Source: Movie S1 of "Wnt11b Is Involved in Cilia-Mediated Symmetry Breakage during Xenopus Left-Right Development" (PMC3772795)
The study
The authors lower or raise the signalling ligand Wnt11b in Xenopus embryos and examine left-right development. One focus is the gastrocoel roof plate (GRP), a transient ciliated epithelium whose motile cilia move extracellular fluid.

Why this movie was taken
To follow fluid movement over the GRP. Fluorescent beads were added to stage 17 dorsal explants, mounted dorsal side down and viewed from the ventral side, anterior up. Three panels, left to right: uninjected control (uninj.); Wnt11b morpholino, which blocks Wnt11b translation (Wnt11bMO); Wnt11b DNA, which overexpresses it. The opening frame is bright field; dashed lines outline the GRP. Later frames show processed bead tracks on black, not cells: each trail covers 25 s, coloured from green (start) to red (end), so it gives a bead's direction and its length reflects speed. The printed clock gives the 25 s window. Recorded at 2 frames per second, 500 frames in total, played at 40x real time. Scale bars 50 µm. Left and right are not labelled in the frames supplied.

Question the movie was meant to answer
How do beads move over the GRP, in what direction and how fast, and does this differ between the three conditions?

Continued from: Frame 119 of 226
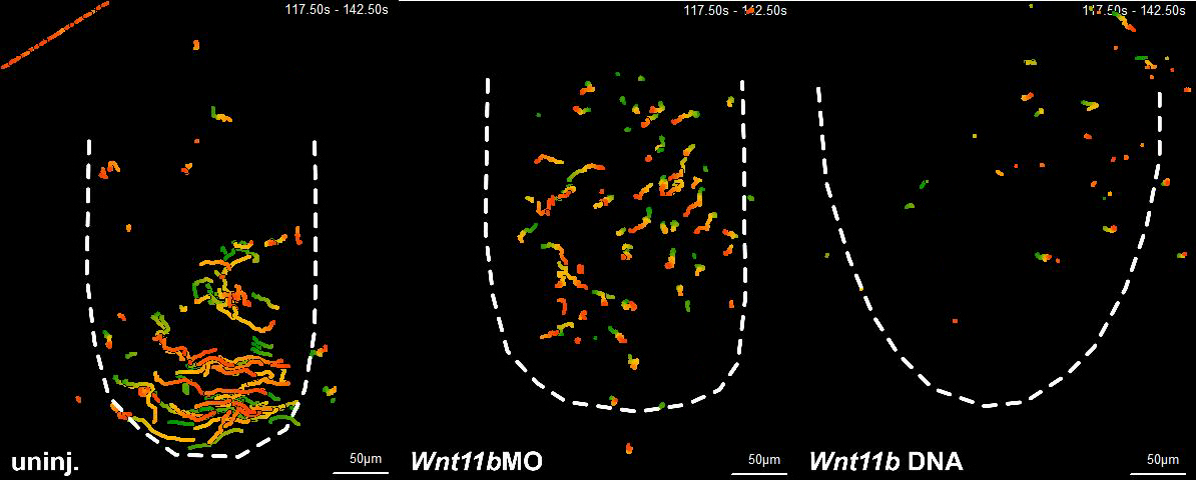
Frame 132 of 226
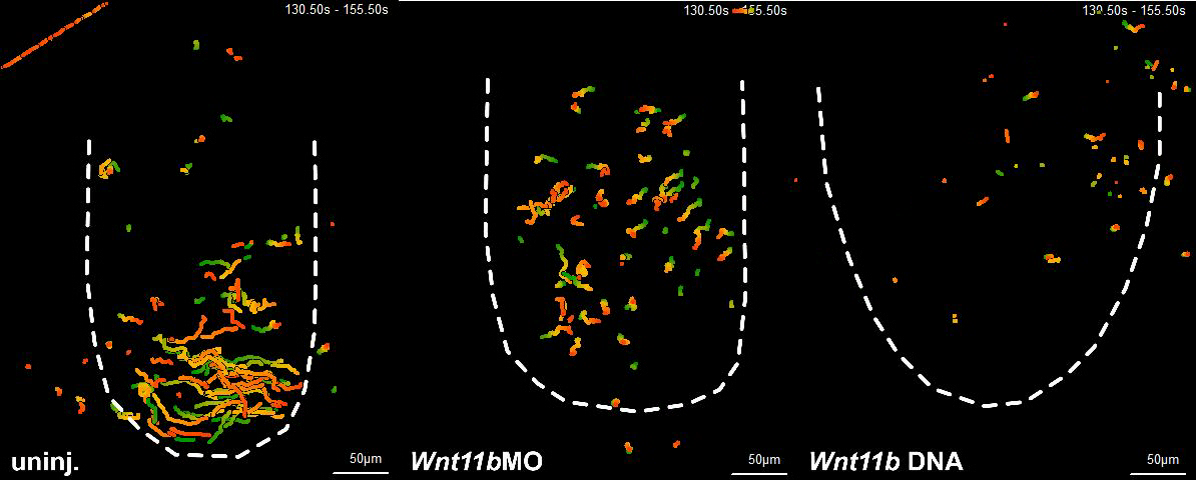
The control GRP keeps pumping toward the outflow side, and the fluid just ahead of its posterior band is moving after all. Fresh beads fill the gap left by the aged arching paths and head crosswise, which supports missing beads rather than stopped cilia. At least one then veers forward toward mid-plate, as expected if some fluid is shed from the band's edge and recirculates. Within the band, beads still curve posteriorly on the upstream side and sweep along the rim, while a compact tangle stays in place nearby, perhaps a bead caught on the surface or in a small eddy. Mid-plate beads take short steps both crosswise and lengthwise, so the push there remains less uniform.

In the morphant, the longer lateral paths give way to a tangle, and no control-like stream develops. In the half toward the control's outflow side the opposite, posterior drift is now at its most uniform, at about 1 µm/s, so fluid there circulates slowly in the wrong direction. With excess Wnt11b, two sparse beads farther posterior leave little more than dots and show no rapid crosswise motion. This hints at weak flow there, but their brief tracks leave the most posterior plate untested.

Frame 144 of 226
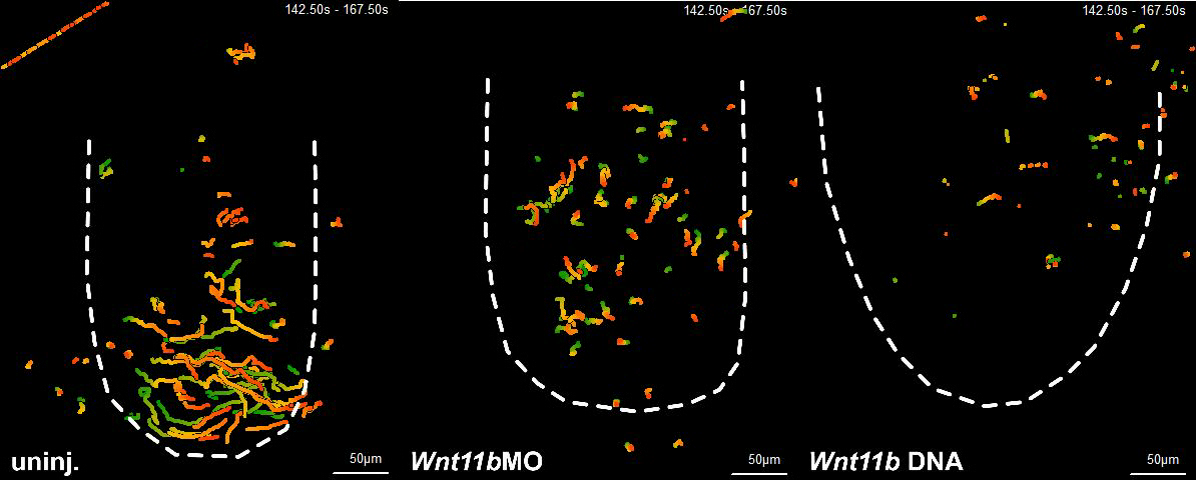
The control GRP keeps driving its posterior current, and fluid leaves across the plate's rim. Fresh paths slant posteriorly through the band, and a few new tracks reach or cross the outflow margin, so the push carries at least a short way beyond the plate. The compact tangle on the upstream side ages without new movement, so its bead left or was lost. In mid-plate, a bead from the upstream flank runs crosswise, while another hooks posteriorly, then turns toward the outflow side. Several short, nearly parallel arcs appear farther forward within about 4 s, suggesting shared local motion, possibly of a bead clump.

In the morphant, one lateral path lengthens anteriorly but its neighbours do not follow, fitting uncoordinated stirring or diffusion on that flank; the opposite half keeps drifting slowly posteriorly and toward the control's upstream side. With excess Wnt11b, one mid-plate and one anterior bead have crept about 20 to 25 µm toward the control's side, so slow drift continues in places. A broken crosswise row of marks may be one bead advancing about 20 µm, or several beads. The two posterior beads fade without extending, so posterior flow there remains untested.

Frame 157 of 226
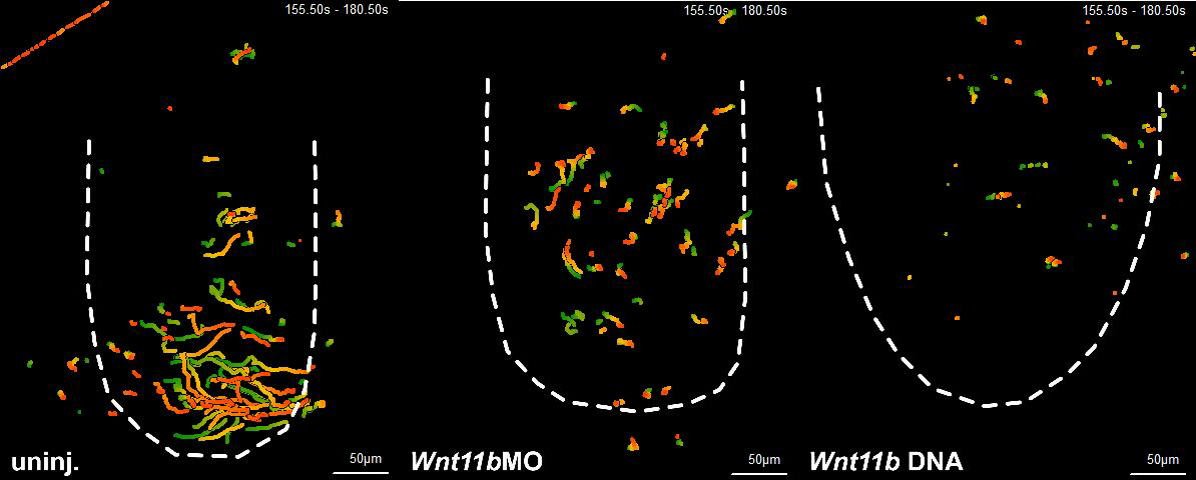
The control GRP keeps its crosswise pump running, with fresh flow concentrated in the centre of the posterior band. Beads from the band's anterior upstream corner run posteriorly, then bend toward the outflow margin, where paths converge. Another bead from almost the same place travels obliquely forward, covering nearly 50 µm in under 10 s, most of it in about 5 s, so this corner probably lies where streamlines divide between the pump and the fluid circulating ahead of it. That peak speed, if it is one bead, exceeds my early 2 µm/s minimum severalfold. Tracks along the posterior rim mostly age, which could mean fewer beads there rather than weaker beating. The short anterior arcs also age, so their shared motion was brief.

Morphant beads still make short excursions without a stream; those toward the control's outflow side keep creeping posteriorly and opposite to the control flow, and headings on the other flank are mixed.

With excess Wnt11b, the crosswise row ages without extending, while one mid-plate bead inches on toward the control's side. Two new posterior dots lie within about 15 µm of the earlier pair; if they are the same beads, fluid there is nearly still, but the tracking gap prevents certainty.

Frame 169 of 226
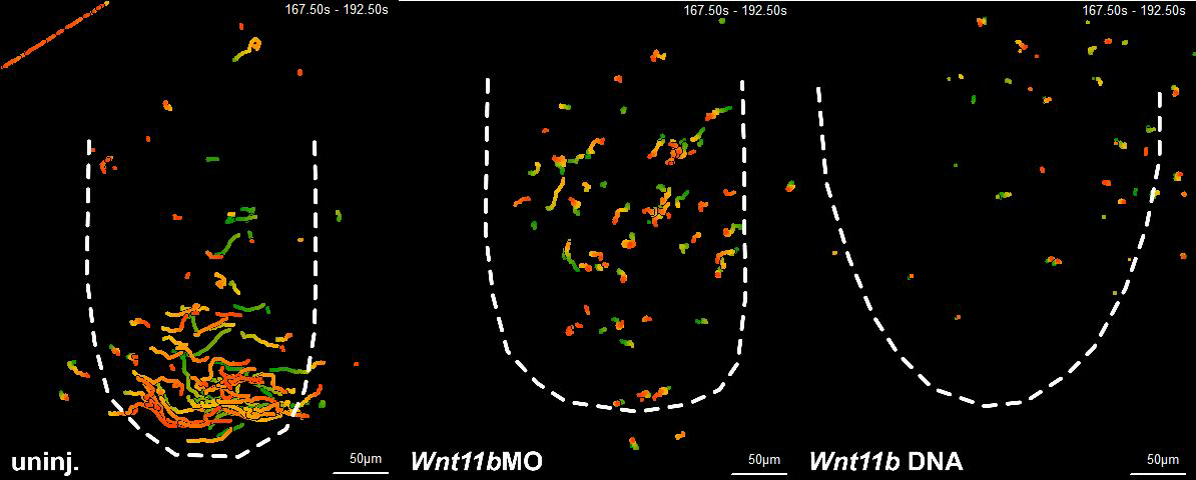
The control GRP keeps pumping crosswise, and its inflow along the posterior rim has revived. Several fresh beads on the upstream flank first run obliquely posteriorly, then bend along the rim and merge into a dense bundle heading toward the outflow side. This supports missing beads, not weaker beating, as the reason tracks there had aged, and it fits a coordinated ciliary push drawing in replacement fluid from the flank. The bead that ran quickly forward from the band's upstream corner gained no further path, so that outward stream was brief or the bead left the tracked layer. Mid-plate beads ahead of the band make only short new moves.

Morphant beads form no such bundle. Toward the control's outflow side they keep a slow common drift, posteriorly and toward the control's upstream side, while several beads on the other flank move forward instead, so the plate's fluid may be circulating slowly rather than being pumped across.

With excess Wnt11b, the two posterior dots reappear at almost exactly the same spots about 10 s later. If they are the same beads, they are barely being carried there, but beads stuck to the surface would look identical, so weak posterior pumping is likely rather than shown.

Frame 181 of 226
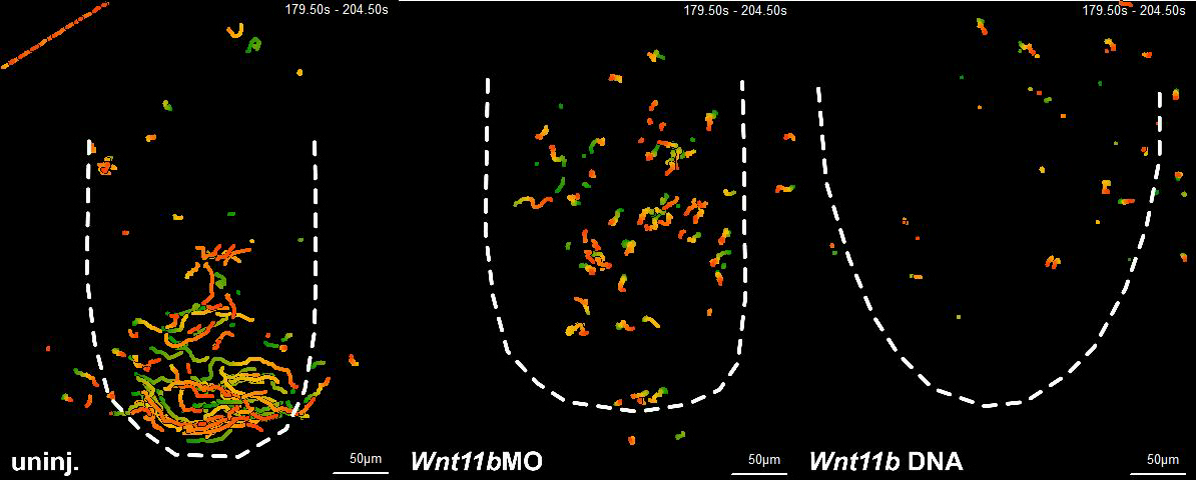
The control GRP is now drawing fluid backward through its middle into the posterior pump. New mid-plate beads first shuttle crosswise and obliquely; then at least one runs posteriorly about 30 µm in roughly 5 s and reaches the arching paths ahead of the band, where tracks splay to both sides. I called mid-plate moves short, but that lull did not last. The crosswise bundle along the posterior rim persists, and at its outflow end a path crosses the margin and bends anteriorly. Inflow from the front and forward-turning outflow both fit fluid circulating around a steady ciliary pump.

The morphant plate still makes no stream. Toward the control's outflow side, beads continue their slow posterior and opposite drift, and at the posterior rim two beads creep about 10 µm each, also toward the control's upstream side. Elsewhere fresh paths stay short and tangled.

With excess Wnt11b, one posterior dot ages in place, but the other spreads about 5 µm toward the control's side, so it may not be firmly stuck. Both hint at very weak transport there, though two beads remain thin evidence.

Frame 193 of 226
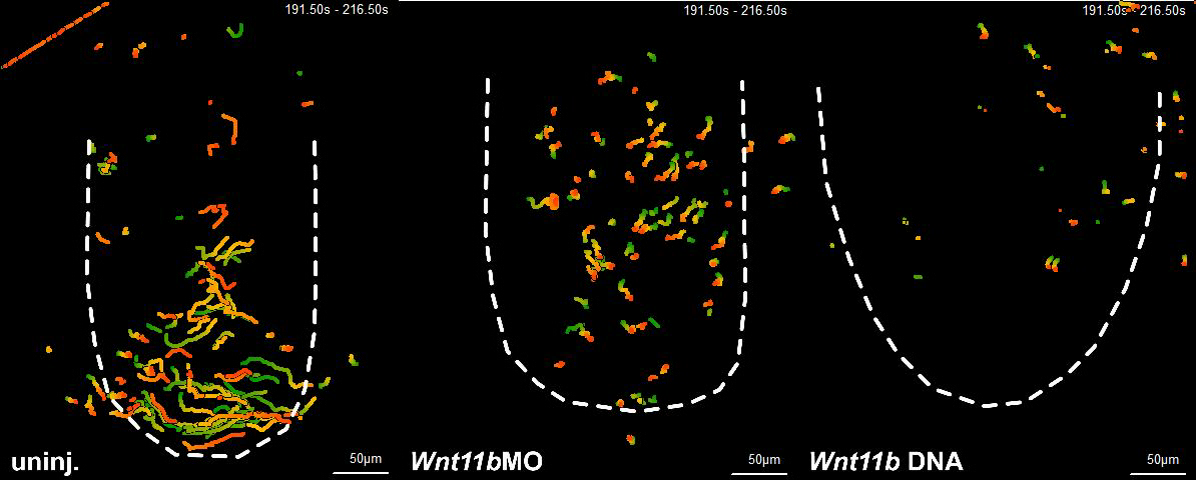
The control GRP keeps feeding its posterior pump from the front. One bead runs posteriorly into the band, then turns crosswise with the current. The mid-plate stream ahead of the band splits, one branch slanting toward the outflow margin and the other toward the upstream flank. Such a split probably reflects fluid dividing between direct entry and recirculation. Those paths then age with few replacements, so this stream may again be intermittent. At the posterior tip, behind the dense bundle, a fresh path about 50 µm long forms in roughly 5 s, so rapid transport reaches almost to the plate's edge. Farther forward, a path of about 25 µm forms within about 4 s, suggesting that brief fast motion also occurs anteriorly.

The morphant still makes no stream. Toward the control's outflow side its beads keep drifting slowly posteriorly and opposite to the control flow, and newly tracked beads in its posterior plate barely move.

With excess Wnt11b, one anterior path extends obliquely posteriorly toward the control's side, while the posterior marks age or vanish without travelling. Pumping there still lacks an adequate test.

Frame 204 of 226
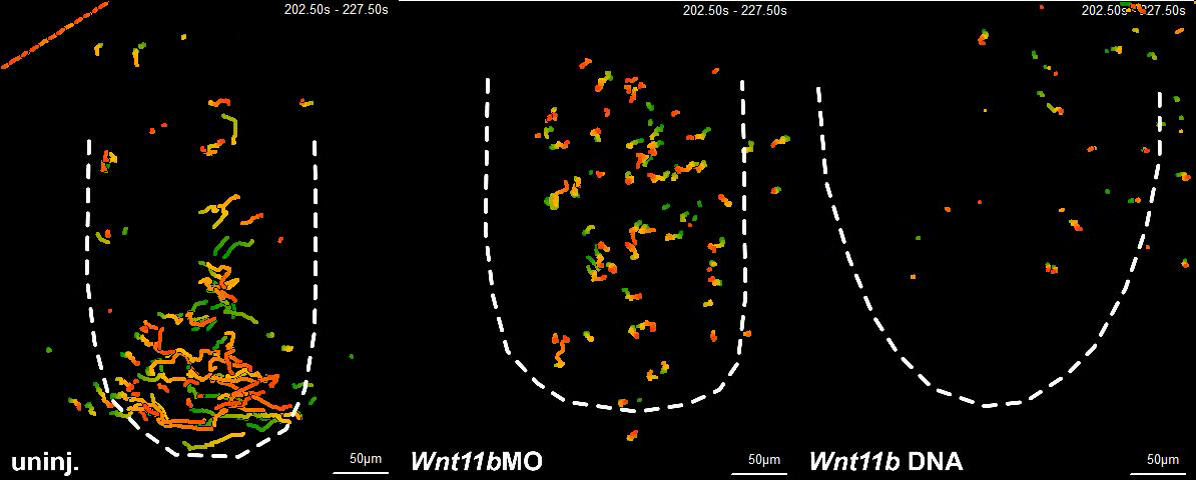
The control GRP has renewed its posterior current. Fresh crosswise paths now fill the band's anterior half, and beads from the upstream flank curve along the posterior rim before joining the stream, as expected if aligned cilia keep drawing in replacement fluid. Toward the outflow side, the newest paths zigzag, so streamlines there are less parallel, perhaps because the cilia's push is uneven or fluid is recirculating. The mid-plate stream that fed the pump has aged largely without replacement; beads just ahead of it tangle for a few seconds, then slow or leave. The band therefore does not depend on steady supply along that route.

In the morphant, one posterior bead travels about 25 µm anteriorly over roughly 12 s, but neighbouring beads do not share its heading. Toward the control's outflow side, the slow drift posteriorly and toward the control's upstream side continues.

With excess Wnt11b, one mid-plate bead inches obliquely toward the control's side. A new posterior dot lies within about 5 µm of an older one and stays put, again hinting at weak transport without excluding a stuck bead.

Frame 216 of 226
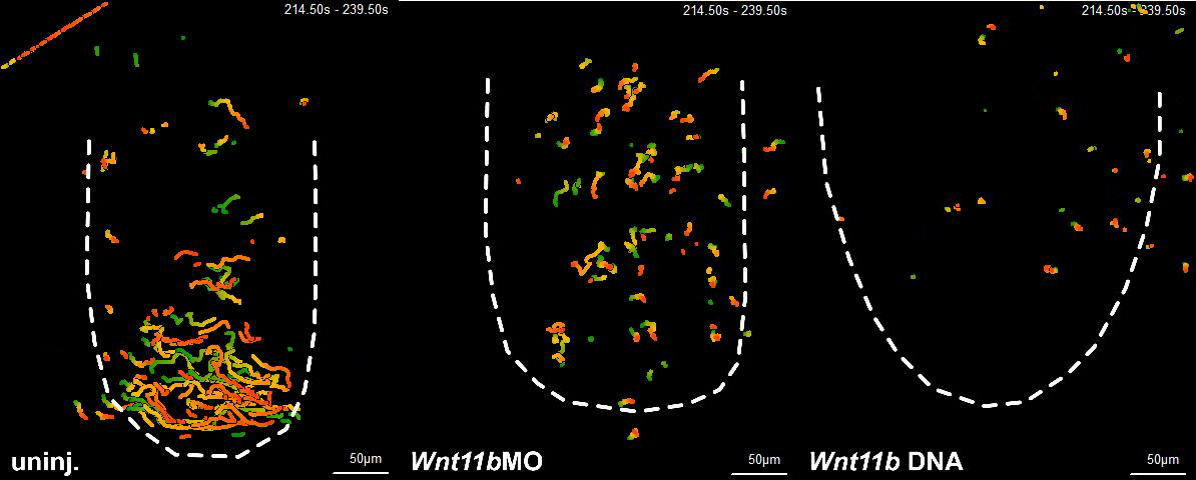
The control GRP is again pumping strongly: fresh crosswise paths fill its posterior band almost as densely as in the first minute, and many on the outflow side slant posteriorly and converge near the rim. The zigzags there largely give way to this bundle, so that disorder was brief. Directed flow also returns ahead of the band. One mid-plate path extends about 35 µm toward the outflow side in about 4 s, and another bead covers about 20 µm that way in 2 s, so local cilia may contribute, although fluid drawn around the posterior pump could also carry it. Farther forward, a bead drifts slowly posteriorly and toward the outflow side. The fast path at the posterior tip fades without replacement.

In the morphant, the posterior bead that moved anteriorly now tangles lengthwise over the same short stretch, so that run was not sustained transport. The opposite, posterior drift toward the control's outflow side of the plate has weakened but is still detectable.

With excess Wnt11b, two mid-plate beads remain within a few micrometres of their earlier positions. This fits weak pumping unless they are stuck, and the most posterior plate remains untested.

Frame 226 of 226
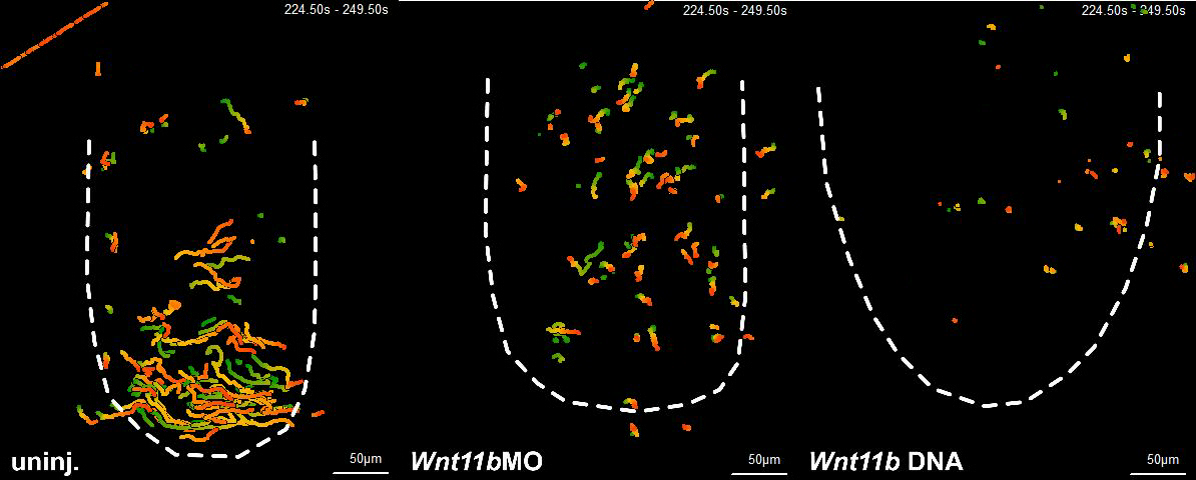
The control GRP is still pumping toward the outflow side as the recording ends at about 250 s, so the cilia sustained this current throughout. A bead from outside the upstream flank crosses the rim and joins the posterior band, while marks appear just past the opposite margin, consistent with inflow and outflow extending beyond the plate. At the band's front, paths cross the midline and bend posteriorly. Fresh mid-plate paths fan obliquely forward and toward the outflow side, so directed motion there persists but is less parallel, through weaker local push or recirculation.

In the morphant, one posterior bead moves roughly 15 µm crosswise without its neighbours following, and no stream forms. Beads toward the control's outflow side are still creeping posteriorly and slightly opposite to the control flow.

With excess Wnt11b, a new posterior dot is too brief to test flow; elsewhere beads advance little, at best creeping toward the control's side. Control-like transport is lost in the morphant, leaving a slow, mostly opposite drift in half of the plate, and appears weak where sampled with excess Wnt11b. Both would fit disturbed ciliary alignment, but missing, short or immotile cilia remain possible.

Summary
Motile cilia on the GRP normally tilt posteriorly and beat together, pushing fluid toward the embryo's left, where reduced Dand5 lets the Nodal cascade start. The control GRP sustained such a current from the first window (about 0–25 s) to the last (224.5–249.5 s). Its posterior band carried beads crosswise toward one side, presumably left. Fluid entered from the upstream flank (50.5–75.5 s), and the rim stream revived by 167.5–192.5 s after its tracks had aged. Mid-plate beads travelled about as fast but more variably: crosswise around 85–110 s, then posteriorly into the band around 180–205 s. Flow at the front was weaker, with brief fast runs.

The Wnt11b morphant never formed a control-like stream. Headings were mixed over the half toward the control's upstream side, but beads in the other half crept posteriorly and opposite to the control flow, at roughly 0.5–1 µm/s, in almost every window. With excess Wnt11b, anterior and mid-plate beads drifted toward the control's side, faster in the first 75 s than later, and very few were tracked over the posterior plate.

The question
Control beads move predominantly crosswise over the middle and posterior GRP, presumably leftward, commonly at about 2 µm/s and briefly near 10 µm/s. Morphant beads show no crosswise stream; their slow shared drift is confined mainly to one half and runs largely the wrong way. Beads with excess Wnt11b keep a bias toward the control's side but average only about 0.7 µm/s at first and 0.3 µm/s later.

The movie answers partly. Frames 52, 108, 169 and 226 clearly separate control from morphant. They support weak flow with excess Wnt11b, but not over its undersampled posterior plate. One explant per condition, unlabelled sides and unresolved cilia leave variability, absolute direction and mechanism open.

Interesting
1. Most control tracks lie posteriorly, yet mid-plate beads move about as fast. The posterior band may therefore hold more beads, or more uniformly aligned cilia, rather than a stronger pump. The pattern is clear in this explant; its cause is unknown. Image cilia and basal bodies along the axis, and track beads at matched density.

2. The posterior current coexists with flank inflow, forward-turning paths and intermittent mid-plate streams. Fluid probably recirculates, so marginal cells may experience uneven flow. I am moderately confident about recirculation, less about its relevance, because an open explant differs from the closed archenteron. Map flow in three dimensions, model the closed cavity, and compare with local *dand5* levels.

3. The morphant's slow opposite drift, and the weak control-like drift with excess Wnt11b, could come from cilia that beat without a common tilt. In Xenopus ectoderm, Wnt11b orients planar polarity away from its source, and its depletion disrupts Vangl2 polarity in the neuroectoderm (PMC5055393), so loss and misplaced excess might both disturb alignment. Yet beads outside the plates drift similarly, so slow bulk flow in the dish is a real alternative, and losing a planar polarity protein can also shorten GRP cilia (PMC4827067). Confidence in the drift is high, in its cause low. Track beads over explants with immobilised cilia, and film ciliary beating alongside basal-body polarity.

